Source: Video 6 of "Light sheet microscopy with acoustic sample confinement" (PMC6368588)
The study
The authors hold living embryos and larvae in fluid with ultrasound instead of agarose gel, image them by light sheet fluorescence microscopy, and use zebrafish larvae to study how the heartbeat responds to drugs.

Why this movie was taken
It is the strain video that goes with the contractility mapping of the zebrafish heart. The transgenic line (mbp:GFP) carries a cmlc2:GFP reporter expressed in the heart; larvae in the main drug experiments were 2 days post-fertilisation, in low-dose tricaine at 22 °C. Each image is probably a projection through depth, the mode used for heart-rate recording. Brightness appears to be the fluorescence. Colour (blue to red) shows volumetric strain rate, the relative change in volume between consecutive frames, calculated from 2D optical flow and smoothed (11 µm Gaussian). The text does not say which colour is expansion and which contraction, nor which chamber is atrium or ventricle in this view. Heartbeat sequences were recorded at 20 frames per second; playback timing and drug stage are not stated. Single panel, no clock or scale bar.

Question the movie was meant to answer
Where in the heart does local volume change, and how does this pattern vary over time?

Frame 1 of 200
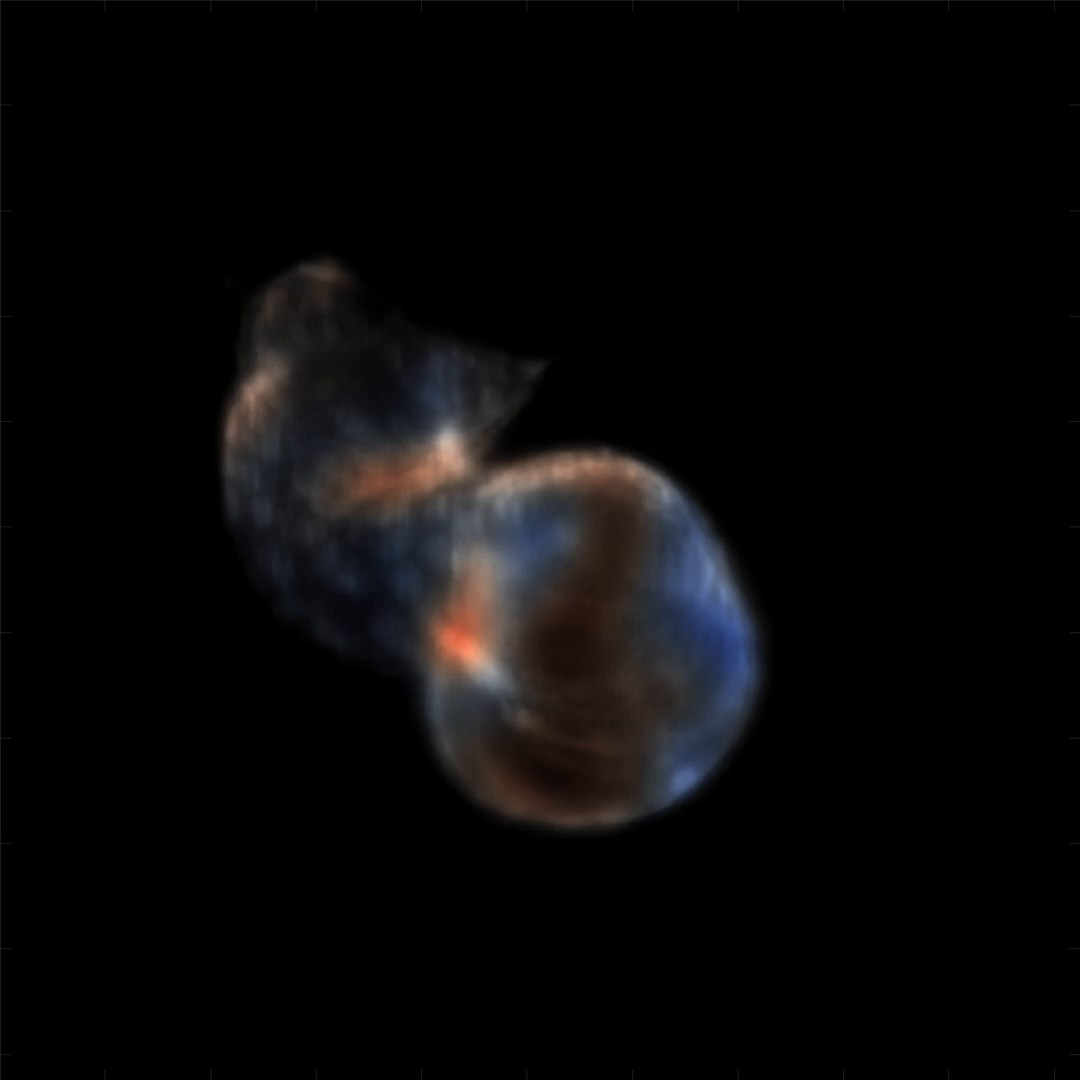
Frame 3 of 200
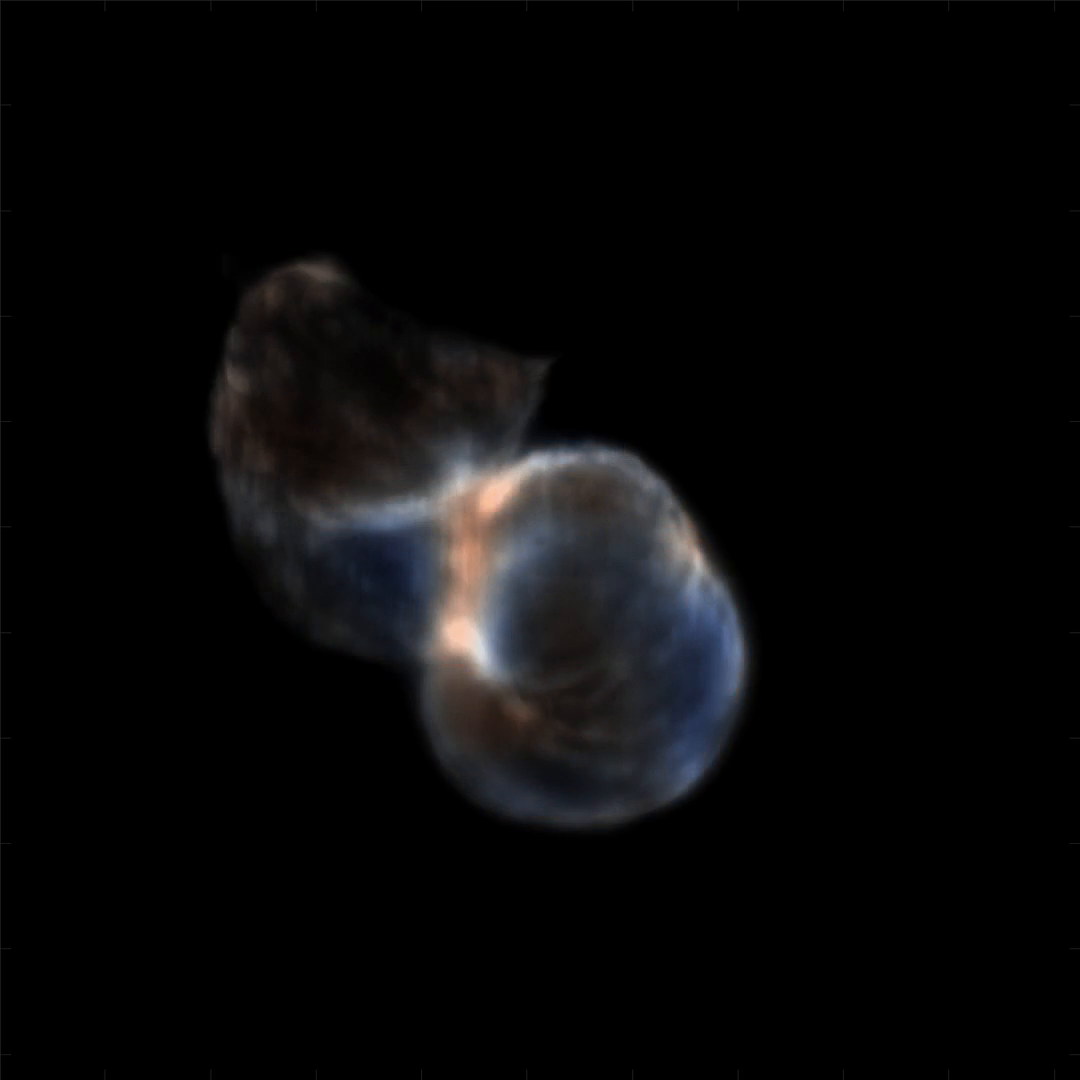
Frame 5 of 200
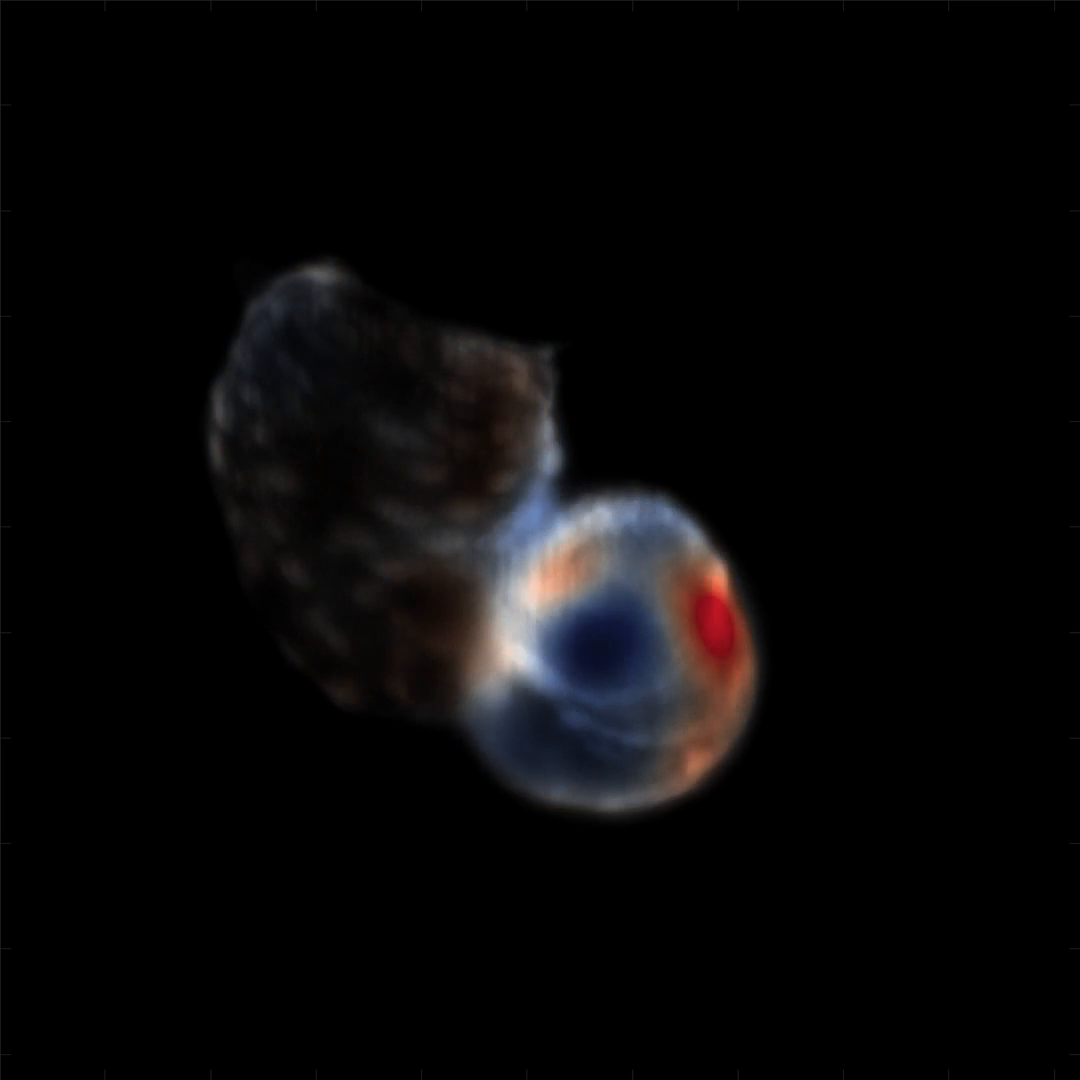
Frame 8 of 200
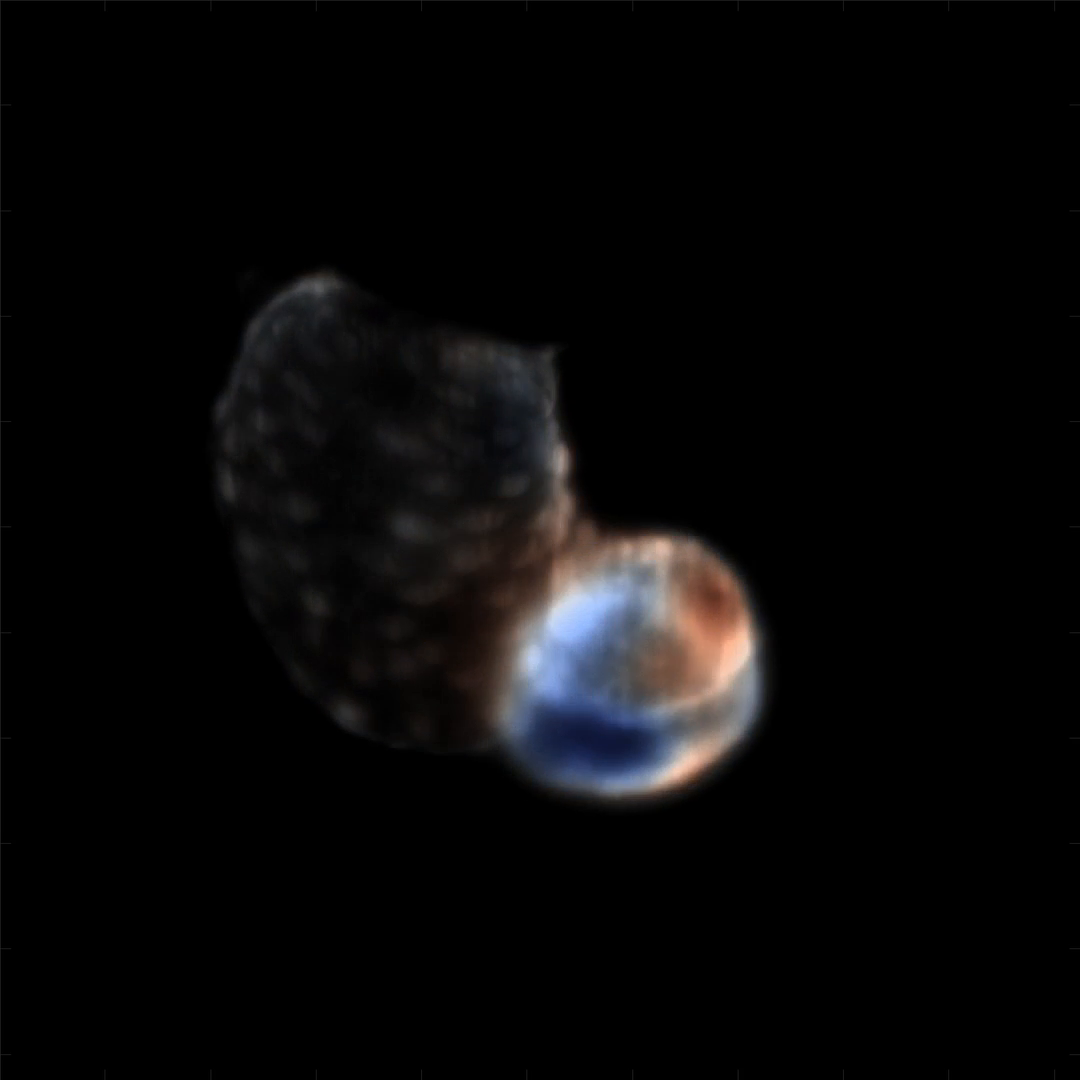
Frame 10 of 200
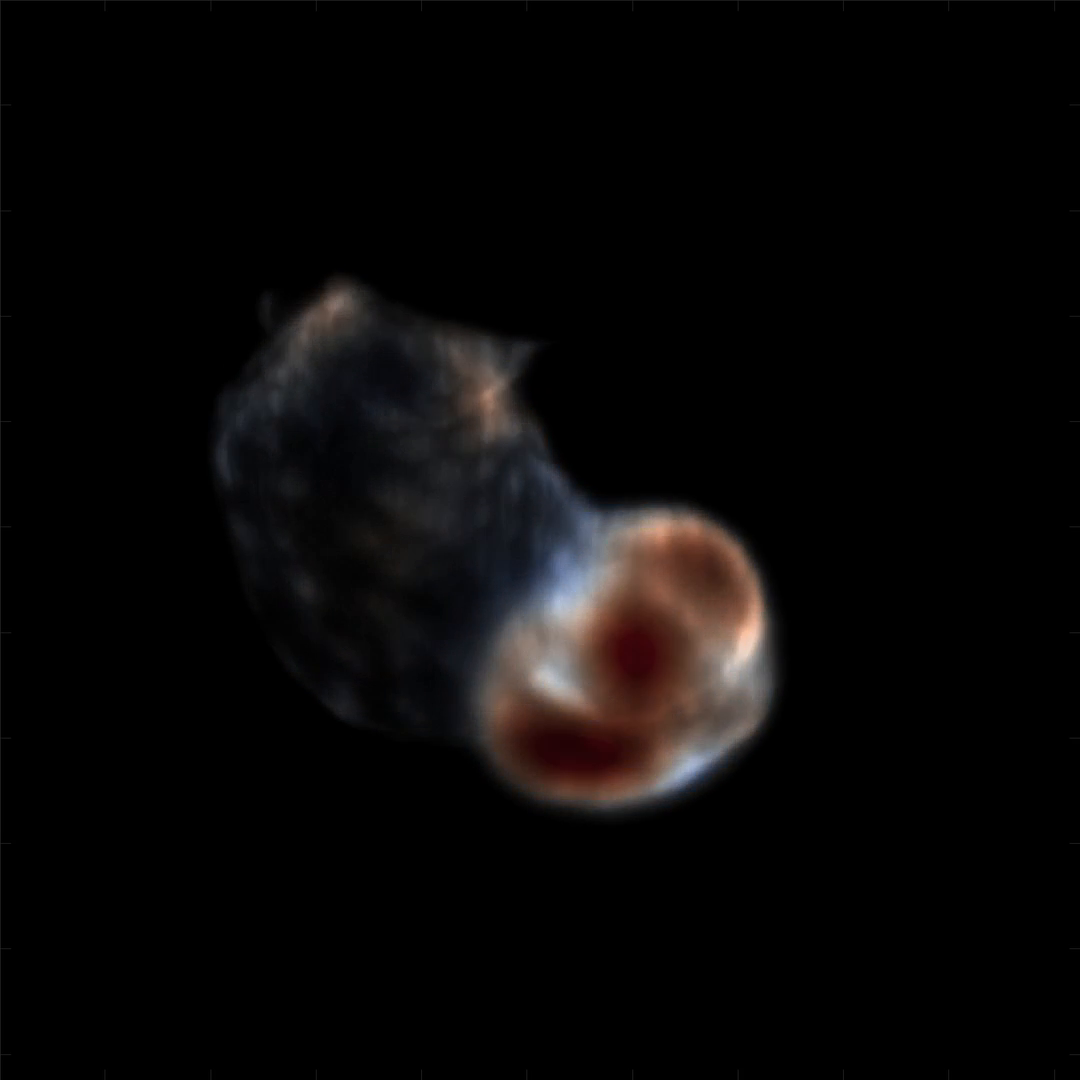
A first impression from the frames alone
The far wall that opposes the interior may be outflow-tract muscle, stretched by ejection and contracting late. Seen: the far wall has the strongest expansion sign in early systole (5, 23, 52, 80, 200) and the contraction sign in late filling (1, 12, 40, 77, 86). No outflow tract has been identified in this view. Established: outflow myocardium expresses myl7/cmlc2 reporters at this stage and is activated after the ventricle, and the fish outflow region distends during ejection. Inference: if the outflow tract overlaps the far wall in projection, it would be stretched as the ventricle ejects and shorten afterwards. The notes considered only thickening, pressure bulging, rotation and folding. The contraction sign coming as late as late filling is a weak point for simple outflow contraction.

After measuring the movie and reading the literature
Far-wall "stretch" needs no outflow vessel
In one zebrafish heart, the far ventricle wall is coloured as expanding when the chamber starts to contract, but a simple contracting shell whose far edge stays put or moves slightly outward gives the same colours, so the patch is not evidence of a stretched outflow vessel, although one hidden there cannot be ruled out.

The test that would settle the question, locating the outflow tract in 3D or with a marker, cannot be run on this projected movie of one heart. Nor do my pixel tests exclude an overlapping outflow tract. What they show is that none is needed.

The observation is real. In each of about 21 beats the far ventricular wall takes the expansion colour as contraction begins (index about +0.60, interior about -0.50) and the contraction colour late in filling (about -0.43, interior positive). Flow recomputed from Video 5, the same recording, agrees in sign in 61 of 70 red and 46 of 46 blue frames, though it was tuned on five frames and matches the published map only at r=0.79.

The colour follows edge motion. The far edge moves outward in 56 of 70 red frames and in none of 46 blue ones. Colour and edge displacement correlate positively at 13 of 13 angles around the rim, so the rule is not special to one site. A model shell with one chamber and no outflow tract gives a red far rim in 36 of 36 settings with a thickening wall and a far edge that is fixed or moves slightly outward, with a blue centre, and the reverse on filling. Without thickening the red rim disappears. Thickening itself was not measured, so muscle thickening is inference.

Several results went against a stronger claim. The patch brightens in 67 of 70 red frames, but so does the rest of the ventricle in 70 of 70, and the patch brightens more in only 22 of 70; brightness therefore says nothing specific about this wall. The wall shortens along its length in 54 of 70 red frames, but by only 0.009 on average. In a positive control, a widening ring laid over the shell also turned the rim red, and in some settings still brightened or shortened along the wall.

Anatomy leans mildly against the outflow tract. A reviewer placed the head toward the bottom of the image, so the outflow is expected there rather than at the right (inference), and by eye no tube leaves the far wall.

The source paper shows the patch in Fig. 4a without comment in the passages read; Figs 4b and 5 give only whole-chamber values. Its Methods treat 2D flow divergence as volumetric strain. The nearest other paper opened, PMC8284633, reports uneven segmental wall motion at 3-5 dpf. What remains is a caution: in this heart, rim colour should not be read as local tissue stretch. I put an ordinary, unevenly contracting ventricle at 70% and the outflow reading at 8%.

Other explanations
1. Outflow muscle stretched by ejection, contracting late (first reader), about 8%. For: timing; outward edge. In my positive control, a ring widening from radius 8 to 10 px over the shell also turns the rim red, so the colour cannot exclude it. Against: with an edge-out shell the ring gives along-wall extension (+0.017 to +0.054), while the movie gives shortening in 54 of 70; but a ring on a concentrically shrinking shell still shortens (-0.052, -0.013), so this is weak. Brightening does not discriminate either (ring plus edge-out shell still brightens, +0.004 to +0.096). A reviewer put the head at the bottom, so outflow at the bottom is expected (inference). No tube leaves the silhouette at the far wall (by eye).
2. Passive bulge of a weak or late-activated ventricular patch, about 8%. For: outward edge; patch brightens less than the rest in 48 of 70 red frames. Against: slight along-wall shortening.
3. Whole-heart rotation or roll as sole cause, about 13%. For: large inward edge swing in late filling (-2.59 px/frame). Against: pure in-plane translation in the model gives only -0.048 and centre zero; out-of-plane roll was not modelled.
4. Display or compression artefact, below 1%: repeats each beat and is partly recomputed from Video 5.

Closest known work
PMC6368588 (source; opened; Fig. 4a): nearest; same heart and same red patch, unexplained. What is left as new is only the caution about reading the rim colour as tissue strain.
PMC8284633 (passages opened): 3-5 dpf cmlc2:GFP ventricle, 3D registration, four wall segments move unevenly, systole stronger near the apex. Same: regional unevenness. Differs: age, 3D method, no paradoxical far-wall sign.
PMC10283270 (passages opened): single-cell regional contractility at 3 and 7 dpf; no such sign in the passages read.
PMC6779468 (passages opened): outflow valves from 56 hpf; valve progenitors surrounded by passive smooth muscle; older than this heart, no far-wall motion in the passages read.
PMC5747520 (passages opened): activation maps at 36-52 hpf; no strain.
PMC6542601 could not be opened.

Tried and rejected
Patch brightening as evidence against stretch: dropped, because the rest of the ventricle brightens in 70 of 70 red frames and the patch exceeds it in only 22 of 70; across all angles colour and brightening are unrelated (r=-0.13). Along-wall shortening as a decisive test: weakened by the positive control. Edge artefact from an inward-moving wall against a static background: wrong sign, since the edge moves outward when red. Multi-scale flow reproduced the colours poorly; a sweep gave no output and was rerun. The first angular script failed and was fixed.

